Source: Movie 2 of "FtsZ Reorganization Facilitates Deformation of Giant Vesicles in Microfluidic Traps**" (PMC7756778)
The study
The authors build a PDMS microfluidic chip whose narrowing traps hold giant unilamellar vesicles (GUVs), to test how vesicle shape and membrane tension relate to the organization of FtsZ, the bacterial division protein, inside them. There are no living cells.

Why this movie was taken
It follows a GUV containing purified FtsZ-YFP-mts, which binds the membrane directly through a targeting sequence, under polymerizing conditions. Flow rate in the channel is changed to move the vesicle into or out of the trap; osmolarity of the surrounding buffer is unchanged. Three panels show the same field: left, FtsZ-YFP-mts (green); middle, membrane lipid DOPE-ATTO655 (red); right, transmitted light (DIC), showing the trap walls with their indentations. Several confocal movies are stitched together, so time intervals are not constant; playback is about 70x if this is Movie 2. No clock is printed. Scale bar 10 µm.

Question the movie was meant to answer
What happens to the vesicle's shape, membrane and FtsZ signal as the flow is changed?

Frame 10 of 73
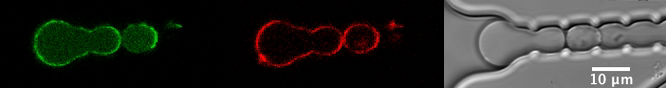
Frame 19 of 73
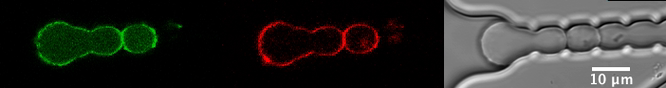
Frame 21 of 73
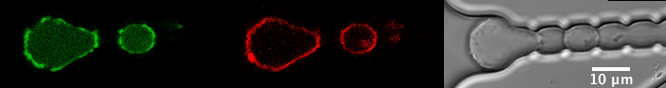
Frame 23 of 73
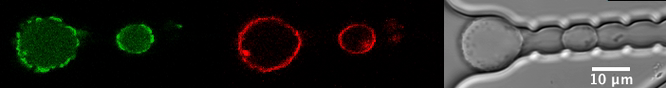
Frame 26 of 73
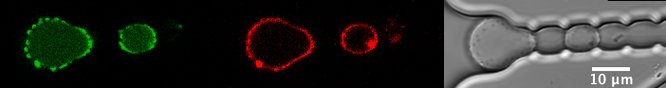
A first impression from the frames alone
The FtsZ coat has memory: nearly the same two-lobed outline is smooth going in and beaded coming out. Seen: at about 22-23 µm length with two lobes, the FtsZ rim is fairly continuous while pushed in (frames 10-19, 31). During withdrawal (frames 48-50) it is beaded at the rear and front cap, and the rear edge is scalloped in transmitted light. On the next push (frame 64) the front lobe is smooth again, although the rear is still patchy. Inference: outline alone does not set the FtsZ state. Driving pressure, lost volume, or slow filament assembly and disassembly could add hysteresis. The evidence is partial, because the vesicle had shrunk and the rear patchiness overlaps between the two directions.

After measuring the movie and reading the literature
FtsZ coat changes at fixed outline; memory unproven
In this one trapped vesicle the FtsZ coat was smooth or beaded at almost the same outline, but direction of travel did not predict which, so recent flow changes plus a short delay explain it as well as a lasting memory would.

The vesicle carries FtsZ on its inner membrane, and the coat has two looks: a continuous rim, or separated beads with a scalloped edge. The first reader saw both at nearly one two-lobed outline and proposed a memory of the direction of travel. The test that this needs, equal tension in both directions, cannot be made: the movie has neither clock nor flow values.

The two states are real. Rear FtsZ variation averages 0.079 in frames 30-35, held in, and 0.218 in 48-50, during withdrawal. Outlines 31 and 50 overlap by 0.931, as well as neighbouring frames do, and five analysis settings agree. Transmitted light shows the scalloping. This rests on one withdrawal pause in one vesicle.

Direction does not predict the state. Inward frame 64 is as rough at the rear (0.263) as withdrawal, with its front lobe inside the withdrawal range. Inward frame 28 (0.247) is rougher than outward frame 20 (0.157). In each, the preceding coat persists, whichever way the vesicle moves; that looks like lag, though each is a single frame.

The coat also changes with little outline change. It smooths over frames 29-32 (0.219 to 0.050) in 1 of 3 push-ins, and beads at 44-45 (0.127 to 0.202, overlap 0.961) in 1 of 2 withdrawals. Movie 1 has one resolved case of beads fading after push-in; Movie 3 shows clear roughening before release in 2 of 4 push-ins.

Some measurements disagree. Frames 48-50 stay beaded without drift; 10-17 roughen during a hold; frame 46 partly recovers; two Movie 3 push-ins are mixed. The red rim also rises slightly in 48-50, so focus may add a little. The vesicle has also lost area by then, which may favour protrusions.

The best reading, at 0.7, is that flow sets tension and FtsZ follows with a short delay. The coat change is seen; flow and tension as cause are inferred. The source paper already gives the tension account, reversibility, and times of about 1.0 and 1.4 min; its S12 shows the cycle and S11 that membrane attachment is needed. The nearest other opened paper found FtsZ cones only after deflation. What is left over is a matched-outline comparison from single events: outline alone does not set the coat. Bistability at one tension is possible, not shown.

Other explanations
1. True hysteresis (two coat states at one tension). For: 48-50 steady and beaded, 30-35 smooth, outline IoU 0.93. Against: flow direction differs in these frames; 64 matches 48-50; 20 v 28 reverse; 29-32 converge. Not excluded. About 0.08.
2. Vesicle changed (less area, lower apparent reduced volume 0.77 v 0.82-0.85, so more spare membrane). For: separates 48-50 from 10-19 and 30-35 and brings 48-50 next to 64. Against as sole cause: the smaller vesicle at 67-73 is smooth (0.084, three-lobed, so not the same outline). About 0.15 as main cause; likely a contributor.
3. Imaging (focus, scan motion, bleaching). For: a single plane; the red rim also rises from about 0.08 (30-35) to 0.10-0.13 (48-50), which may be real scalloping or poorer focus. Against: FtsZ CV is well above the noise floor and DIC agrees at 50; red is higher still (0.15-0.21) in 10-19 when FtsZ is smooth. About 0.07.
4. Stitching: hidden time could lie between clips. The wall-shift test found one jump of 0.4 px (35-36) only, so it cannot locate cuts; a hidden pause between 44 and 45 is not excluded. It alters rates, not the existence of the two states.

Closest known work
PMC7756778 (opened in full; source and nearest): same vesicles, tension as driver, reversibility, times both ways. Left over: only the matched-outline comparison and the coat change preceding the shape change, each from one event in this movie. PMC8175707 (passages opened): FtsZ-YFP-mts on the outside of GUVs gives no clear deformation when tense and inward cones after deflation; same tension dependence, other membrane side, no trap and no cycling in the passages read. PMC4346611 (search abstract only, a check, not opened): clathrin budding is favoured at low and inhibited at high tension.

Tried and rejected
Corrected on re-check: an earlier draft counted Movie 3 as 2 of 3; it is 2 of 4. It also said the red rim does not follow; it rises slightly from 30-35 to 48-50. It gave too low a noise range and too high a likelihood (0.85).
Front-cap values with touching vesicles were dropped. DIC arc variation was dominated by trap walls, so DIC is by eye. Body-of-revolution volumes ignore the 13 µm ceiling and are rough matches only. Search for clip joins by wall shift found nothing usable. Movie 3 CV is noisy because FtsZ there lies in a few large patches; sphere frames with noise up to 0.40 were not used. Slow rise in 10-17 was not explained; a red lipid clump sits in the same place.

